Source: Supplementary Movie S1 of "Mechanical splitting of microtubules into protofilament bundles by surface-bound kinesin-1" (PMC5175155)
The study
The authors use a cell-free gliding assay, in which kinesin-1 motors fixed to glass propel stabilised microtubules, to study the condition of the filaments during transport. They compare motor surface densities, motor constructs with different surface linkers, and microtubule compositions, using fluorescence microscopy, SEM and AFM.

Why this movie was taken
It is a basic example of the assay with GFP-kinesin, a truncated kinesin-1 (motor and neck regions fused to GFP) held on the glass by anti-GFP antibodies over a casein-blocked surface. Only the microtubules are shown: they contain TRITC-labelled tubulin (standard mix 20% labelled) and appear white on black; GFP is not imaged. The standard motility solution contains paclitaxel, 1 mM ATP and an oxygen scavenger system. Single panel, widefield fluorescence, 100x objective. There are 60 frames; the printed clock runs from 00:00 to 01:58, labelled "s" but most likely minutes:seconds, so about 2 s per frame. Scale bar 10 µm. The motor density used for this movie is not stated.

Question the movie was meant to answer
How do the microtubules move, and do their shape and integrity change, as surface-bound GFP-kinesin transports them?

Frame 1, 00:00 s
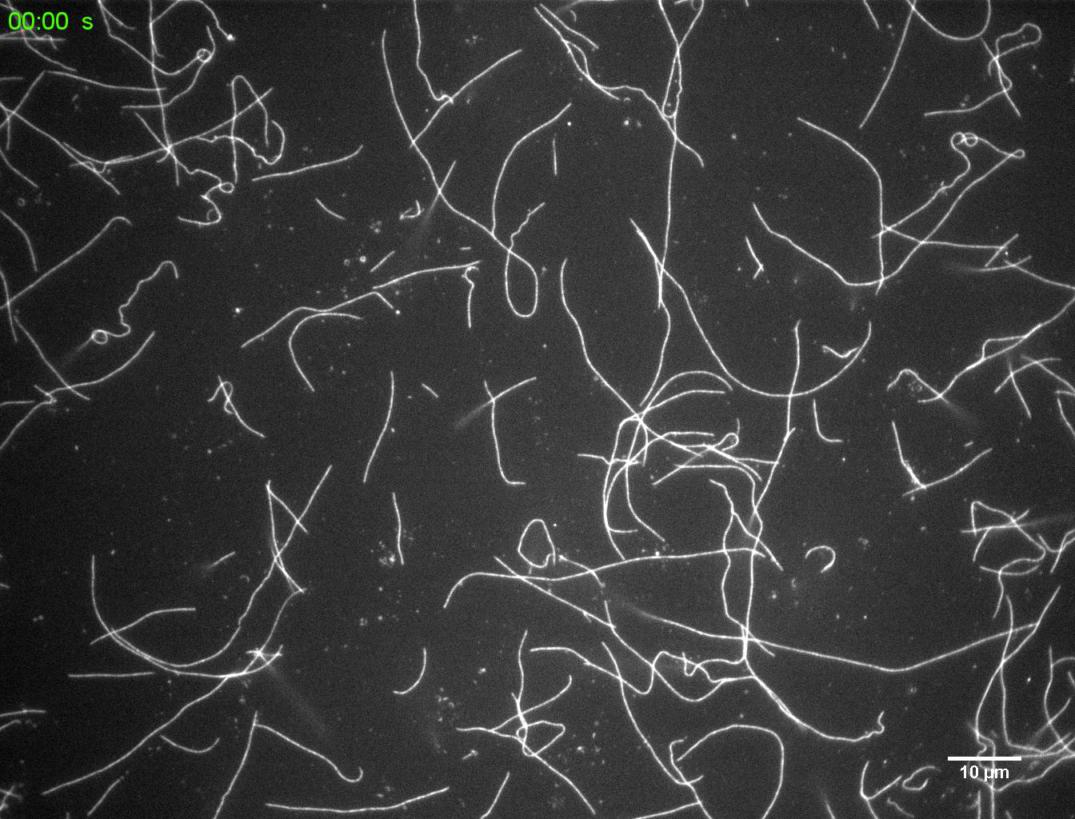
Kinesin-1 heads anchored to the glass through GFP and anti-GFP antibodies form a stationary carpet of motors, and the microtubules are their moving cargo. In known kinesin-1 mechanics, each motor hydrolyses ATP to take 8 nm steps toward the plus end. Since the motor cannot travel, it pushes the filament the other way, minus end leading, typically at several hundred nanometres per second with 1 mM ATP. Paclitaxel holds the lattice together without free tubulin, so lost length would suggest breakage or lattice damage rather than ordinary dynamic instability. The experiment asks whether the motors' pulling and pushing deforms or damages the filaments.

The TRITC-labelled microtubules are already varied: short rods of a few micrometres lie among filaments tens of micrometres long, many crossing. Most are sharp along their length, so they are held close to the glass, while a few fade into blurred stretches that have probably lifted off. Thermal motion barely bends a microtubule at this scale, so the hairpins, waves and micrometre-sized loops probably record motor forces acting against pinned or obstructed segments, although landing and handling could contribute. Small specks may be tubulin fragments or aggregates. One frame cannot show speed, polarity or ongoing damage.

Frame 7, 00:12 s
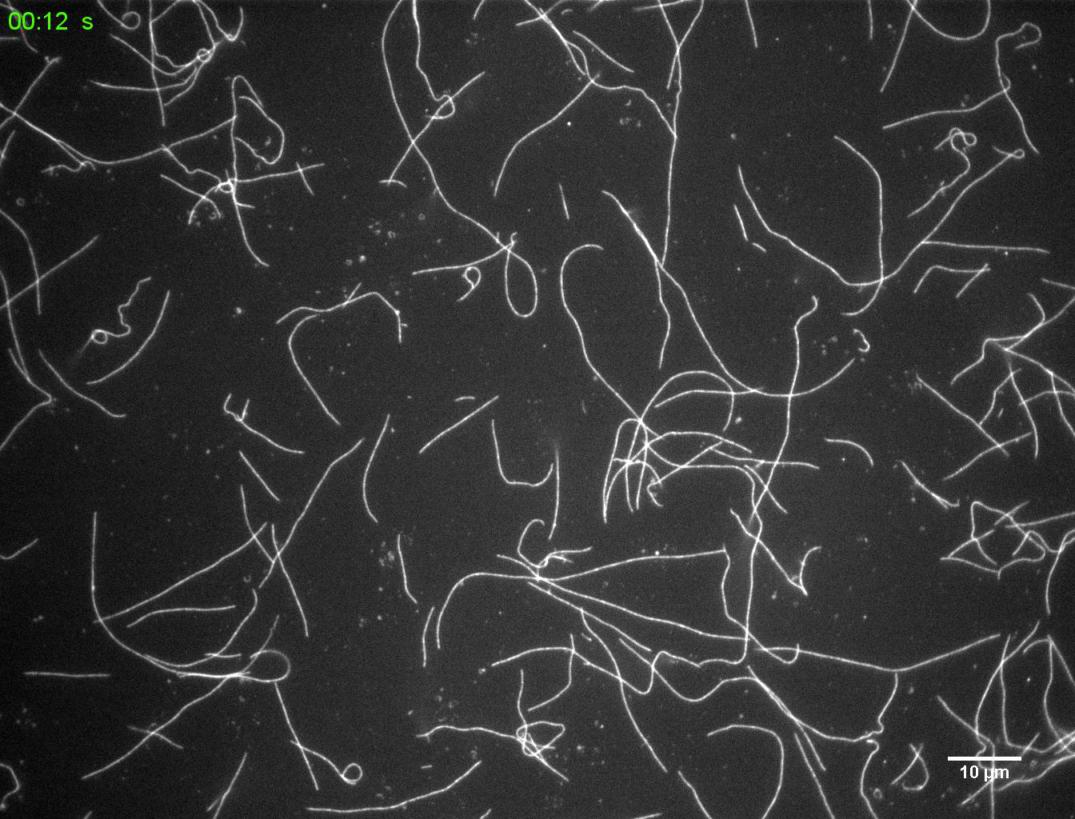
Kinesin-1 is actively driving the microtubules. Free, fairly straight filaments glide along their own axes in different directions, covering roughly 5-6 µm in 12 s (about 0.43 µm/s for isolated rods). That is somewhat slower than the 0.59 and 0.95 µm/s reported in other kinesin gliding assays [PMC5522458, PMC3108588], where motors, surfaces and buffers differ. The directions presumably reflect each filament's landing polarity, because the motors are not aligned.

The long hairpin filament advances at one end while its wavy tail is drawn in, yet the bend stays put. Motors along its length probably hold the lattice to the path its tip explored, so a persistent bend need not mean a pinned segment, as I suggested earlier. Leading tips can change that path: a hooked tip near the bottom edge closes into a small loop as its trailing part keeps advancing, consistent with an obstructed or misdirected tip.

Some blurred stretches come into sharp focus, supporting lifted segments being captured by surface motors. Crossing filaments separate, but I see no unambiguous breakage or end shortening.

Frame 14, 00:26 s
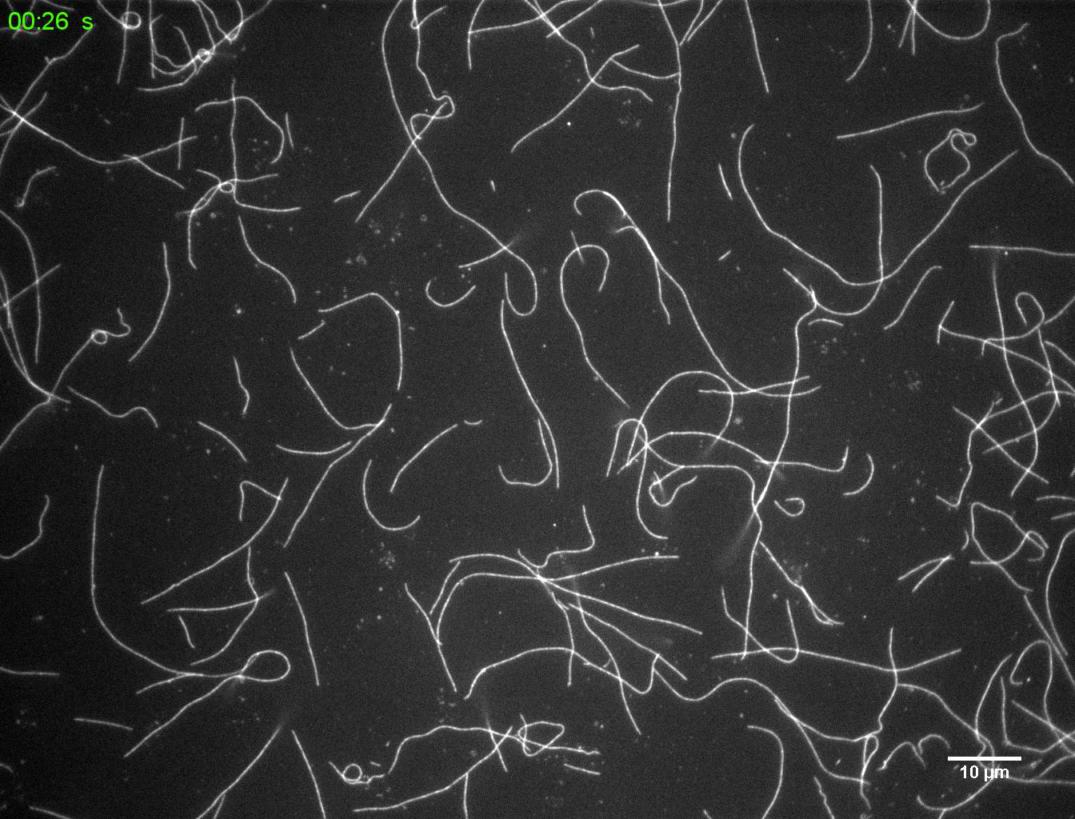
Kinesin-1 keeps pushing filaments whose leading ends are being turned, so new hooks form as transport proceeds. One near-straight microtubule runs into a stationary bright speck, probably stuck aggregate, and within a few seconds its tip bends sharply aside. The motors behind probably keep pushing a stalled tip, which buckles. A short filament nearby curls back with no visible obstacle and closes into a ring about 3-4 µm across. There, an unseen defect or off-axis capture of the free tip by motors could be responsible.

Other leading ends sweep into arcs, turning both clockwise and counterclockwise, which argues against one shared handedness. A small pre-existing coil stays in place while its wavy tail is drawn in and the other end emerges and extends, so the lattice threads through a fixed track, strengthening the path-following idea.

Near the central crossing, a stretch blurs into a fan, probably a freely swinging end that motors have not captured. I see no certain breakage.

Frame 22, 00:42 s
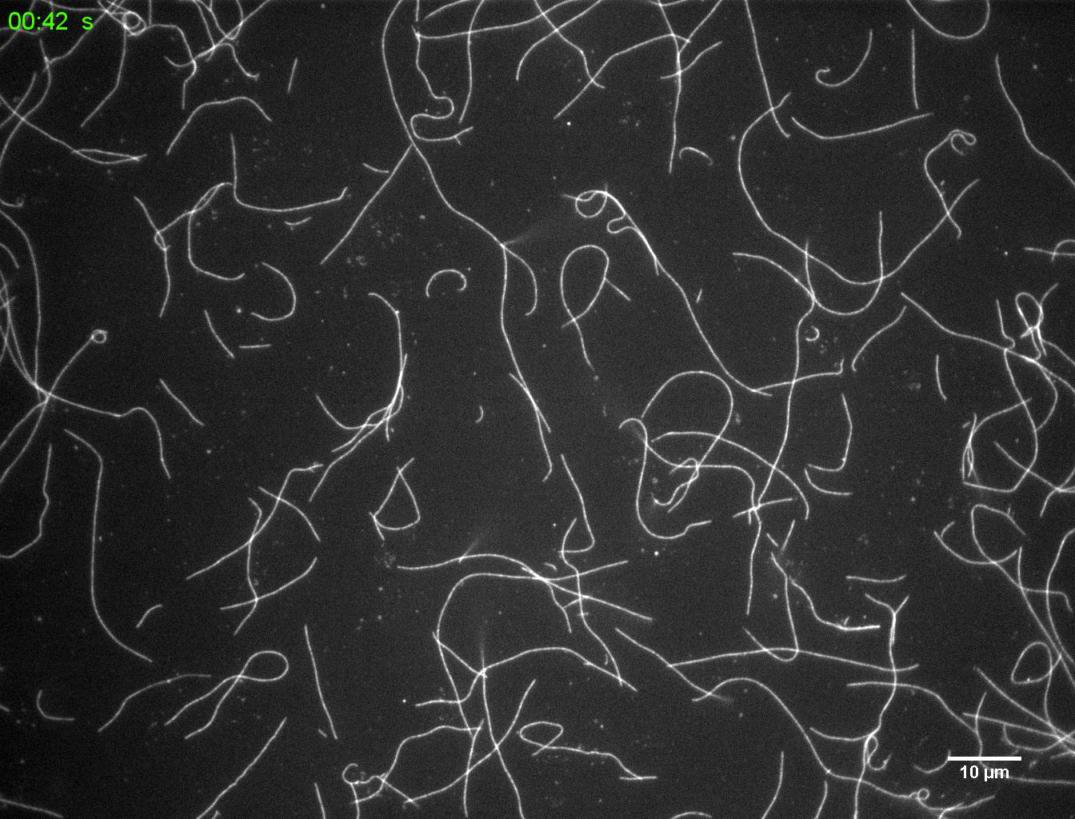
Kinesin-1 now splits a microtubule at its leading end. Near the top, right of centre, a short filament's tip bends sharply aside at about 00:30, and by 00:32 it forks into a bright prong that glides on and a dim prong that stays put. The filament then slides past, so by 00:42 the dim prong hangs from its trailing end. Surface that was empty before the tip arrived rules out a stationary speck. Motors probably bent part of the tube's wall away as a protofilament bundle; in other gliding assays, splitting at the tip likewise turns a microtubule abruptly [PMC5522458]. Lower down on the right, where two tips run side by side, a hooked tip about 1 µm long also appears to be left behind by 00:34, probably broken off.

Other bends are reversible. The ring near the central crossing opened within about 10 s, slid out and became a nearly straight rod. The arched filament near the field's centre kept its length: its leading tip curved round to meet its own body, advancing about 7 µm as its tail withdrew similarly (roughly 0.4 µm/s). Another microtubule threads through a nearly square, stationary corner.

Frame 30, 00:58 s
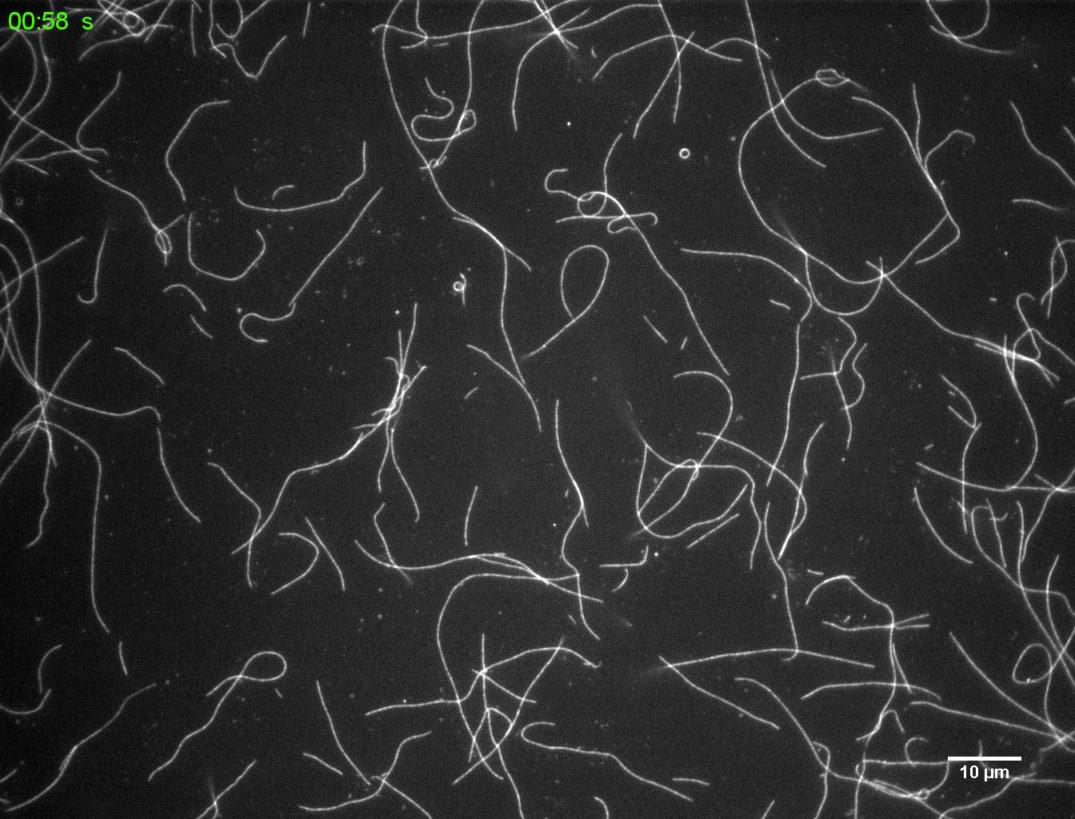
Kinesin-1 completes one split and curls the damaged filament. Near the top, the dim side piece drops off the short microtubule's trailing end at about 00:44 and stays behind, under 1 µm long and roughly a quarter as bright per length as its parent, as expected if it carries only some of the protofilaments. The parent then closes into a ring about 1.5 µm across within about 6 s. Lost or opened protofilaments could make its lattice softer or curved, although motors driving it along a track set by the deflected tip could also hold the ring. Left of the central loop, the C-shaped filament curls into a similar ring, and dim, frayed material shows beside its tip as it closes, perhaps another bundle peeling off. Thermal forces are far too weak for such curvature.

The central looped filament still conserves length: its tip extends about 7 µm while its tail withdraws similarly through a stationary loop.

A long horizontal microtubule shows how shortening could be misread. Its right end retreats about 6 µm while the sharp left end barely advances, ending in a faint fan, probably the leading end pushed off the motor carpet and swinging.

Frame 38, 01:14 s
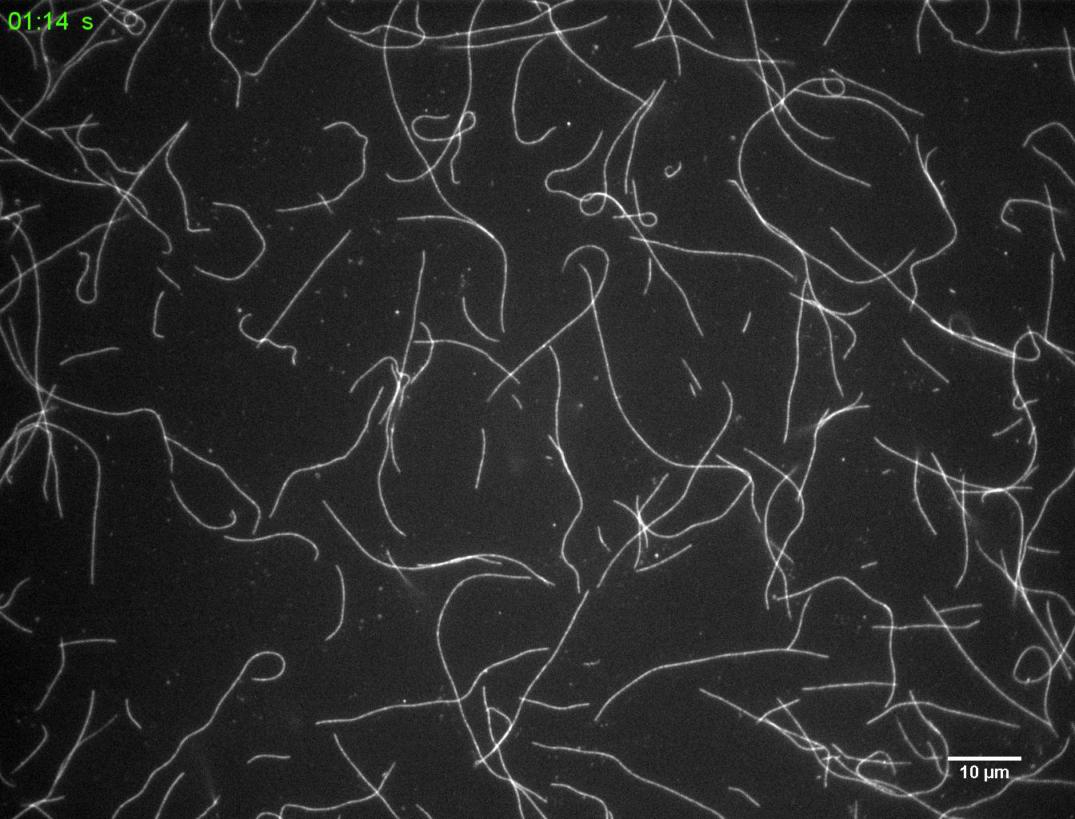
Kinesin-1 propulsion pulls filaments out of their tightest rings, but one leaves part of itself behind. Both roughly 1.5 µm rings have opened. Left of the central loop the ring unwinds between about 01:04 and 01:08, and the filament leaves as a gentle curve. By 01:12-01:14 faint material remains where the ring had been, on surface that was clear just before the filament curled there, so this is probably a piece split from the curled tip. Elastic recoil plus motor pushing would straighten the rest. The upper ring unrolls by about 01:04 into a small hook, which travels only a short way before its other end curls again by 01:14. Escape is therefore possible without the lattice being intact.

The long horizontal microtubule supports the lifted-end explanation. Its fanning left end becomes sharp and advances about 11 µm while the right end retreats only about 6 µm, so visible length returns without growth. Another blurred stretch, below the central loop, sharpens within about 6 s into a long arc whose tip then glides up toward the loop, as expected if motors recapture a swinging leading end.

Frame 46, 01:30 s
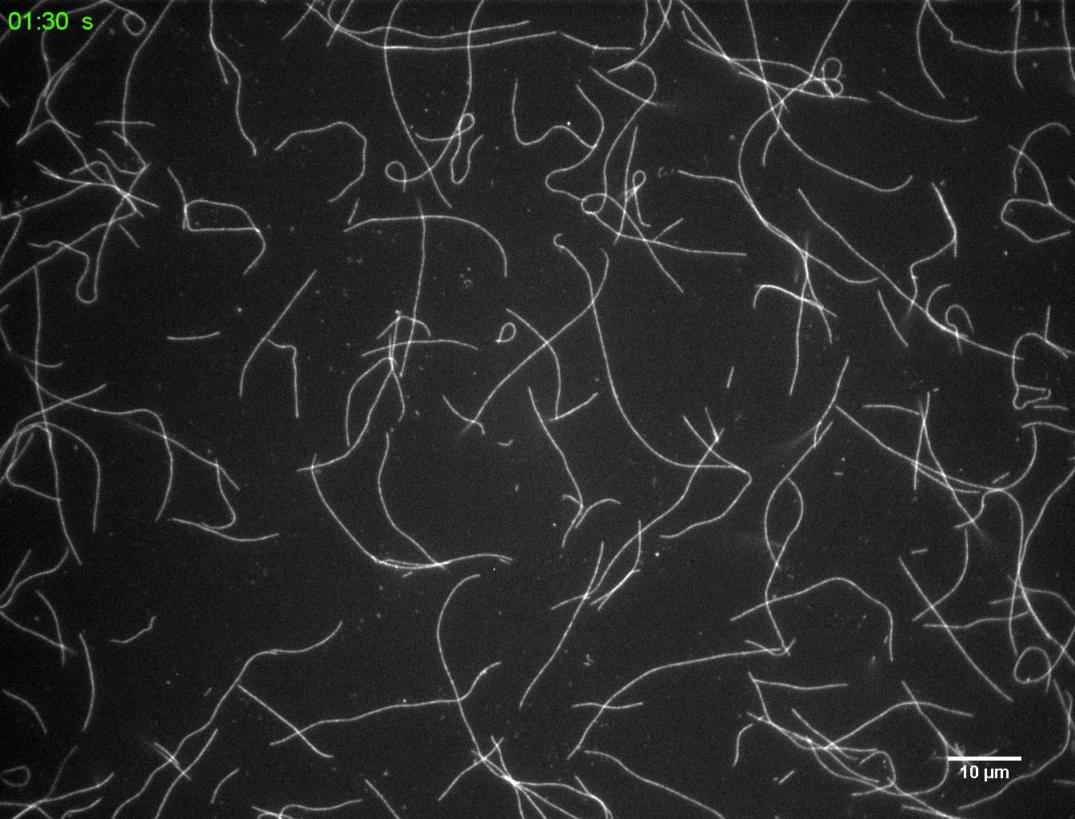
Kinesin-1 splits a second short microtubule and leaves its pieces turning on the surface. Near the top, the filament that had left its ring curls again; between about 01:16 and 01:24 it separates into a straighter, bright part that glides away and a dim curl about 1 µm across, roughly a third as bright per length as the parent. The curl then changes orientation every few seconds in one place. The remnant of the ring left of the central loop, now clearly a dim curl, does the same. This fits protofilament bundles, which in other gliding assays move in circles [PMC5522458]: motors probably still push them, but their strong curvature keeps them circling.

Near the field's centre, the microtubule that shed that remnant hooks again by about 01:24 and closes a ring roughly 2 µm across by 01:28, with no visible obstacle. The large hook at lower left opens around 01:20-01:22.

The long diagonal filament below centre advances about 7 µm as its tail withdraws. The central loop now shows two free ends, but these belong to two filaments: the diagonal's own trailing end, retreating round the loop, and the leading tip recaptured from below. No break is needed there.

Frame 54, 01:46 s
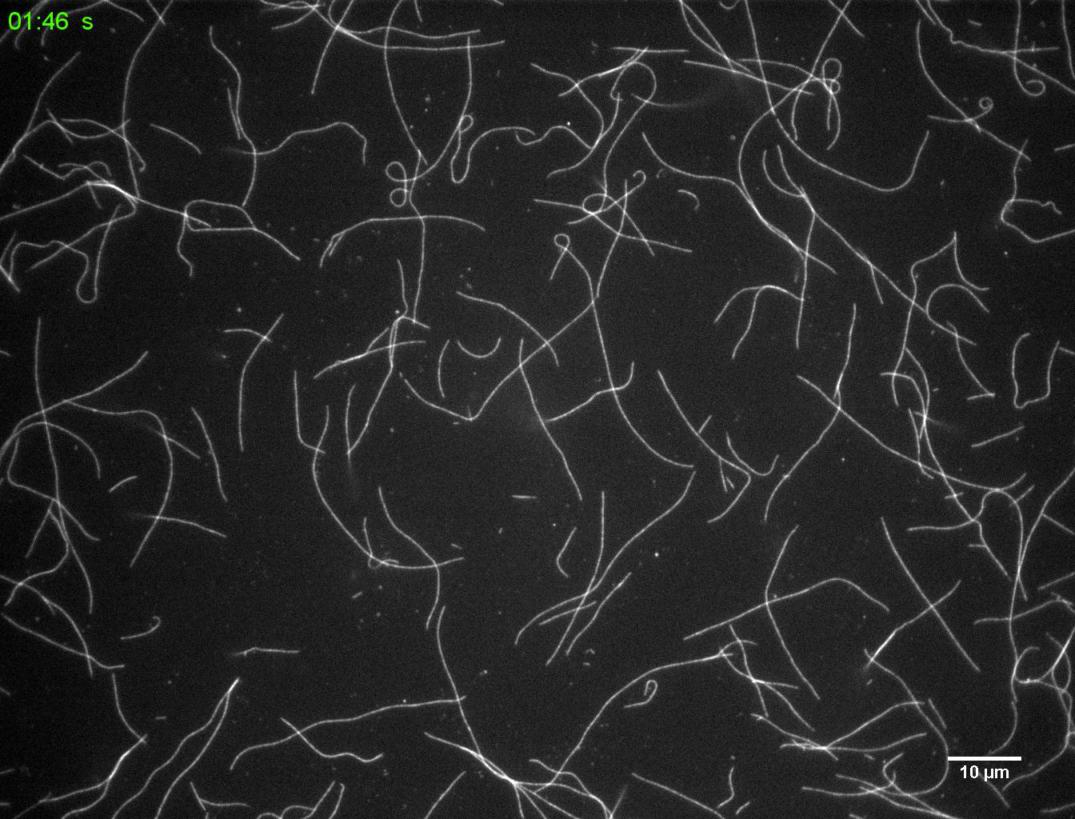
Kinesin-1 pushes a long microtubule through a loop of its own making. Above the field's centre, its hooked leading tip completes a loop about 2 µm across by roughly 01:36, then emerges on the far side, while the distant tail withdraws about 7-8 µm. The loop stays put as lattice feeds through it, so sharp bending need not stall transport; motors along the curve probably hold the following lattice to the tip's path.

Shorter filaments again relax. The ring near the centre opens by 01:36 and becomes a shallow arc by 01:44, this time leaving nothing visible behind, so bending does not always cost a piece. At lower left, a small filament curls into a tight ring and partly reopens. Right of centre, below a long curved filament, another short microtubule lying alone doubles back on itself from about 01:40. Near the top, the dim curl keeps turning where it was shed.

The arched filament at lower right advances about 7 µm at one end and retreats similarly at the other, conserving length at about 0.4 µm/s. To its upper left, a blurred, probably free-swinging stretch sharpens into a wavy filament, consistent with motor capture. I see no certain new break here.

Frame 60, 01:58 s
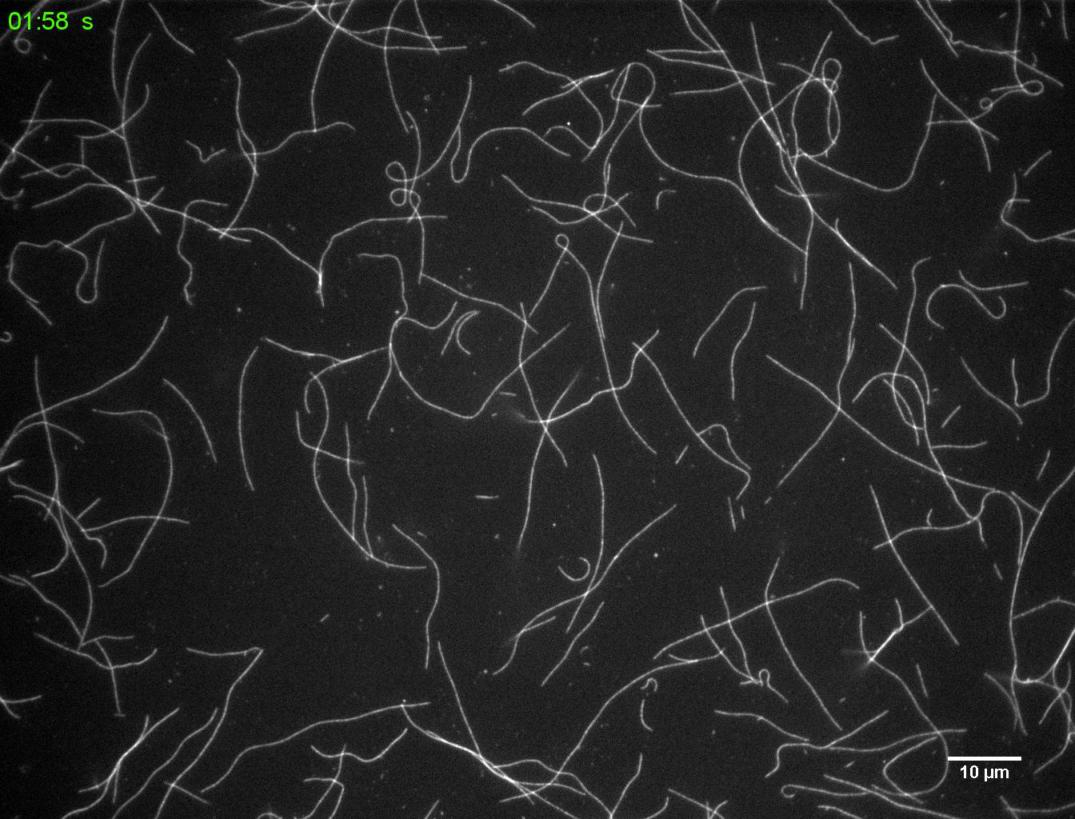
Kinesin-1 breaks a microtubule. The short filament that doubled back on itself, lower right of centre, is still one piece at 01:54, its freed tip gliding out beyond the bend. By 01:56 it comes apart at the side of the bend, and by 01:58 a rod and a small arch lie more than 1 µm apart with a faint speck between them. It was isolated while it curled, so overlapping filaments cannot explain this. Motors probably kept pulling the front part while the tight bend held the rest. At lower left, the filament that had ringed slides away and leaves a dim scrap, about 1 µm or less, where its ring had been: another piece shed.

Toward the right, a sharply peaked line separates at its apex from about 01:50, with two ends that recede in opposite directions. This is not a break. The two filaments had joined one track from separate places earlier, their shared stem was about as bright as both arms together, and each tail has now withdrawn. Just beside it, an arched microtubule's tip curls into a hook.

At the central crossing, a stretch of about 18 µm blurs and then sharpens within about 4 s, too fast for gliding, so motors probably captured a lifted segment.

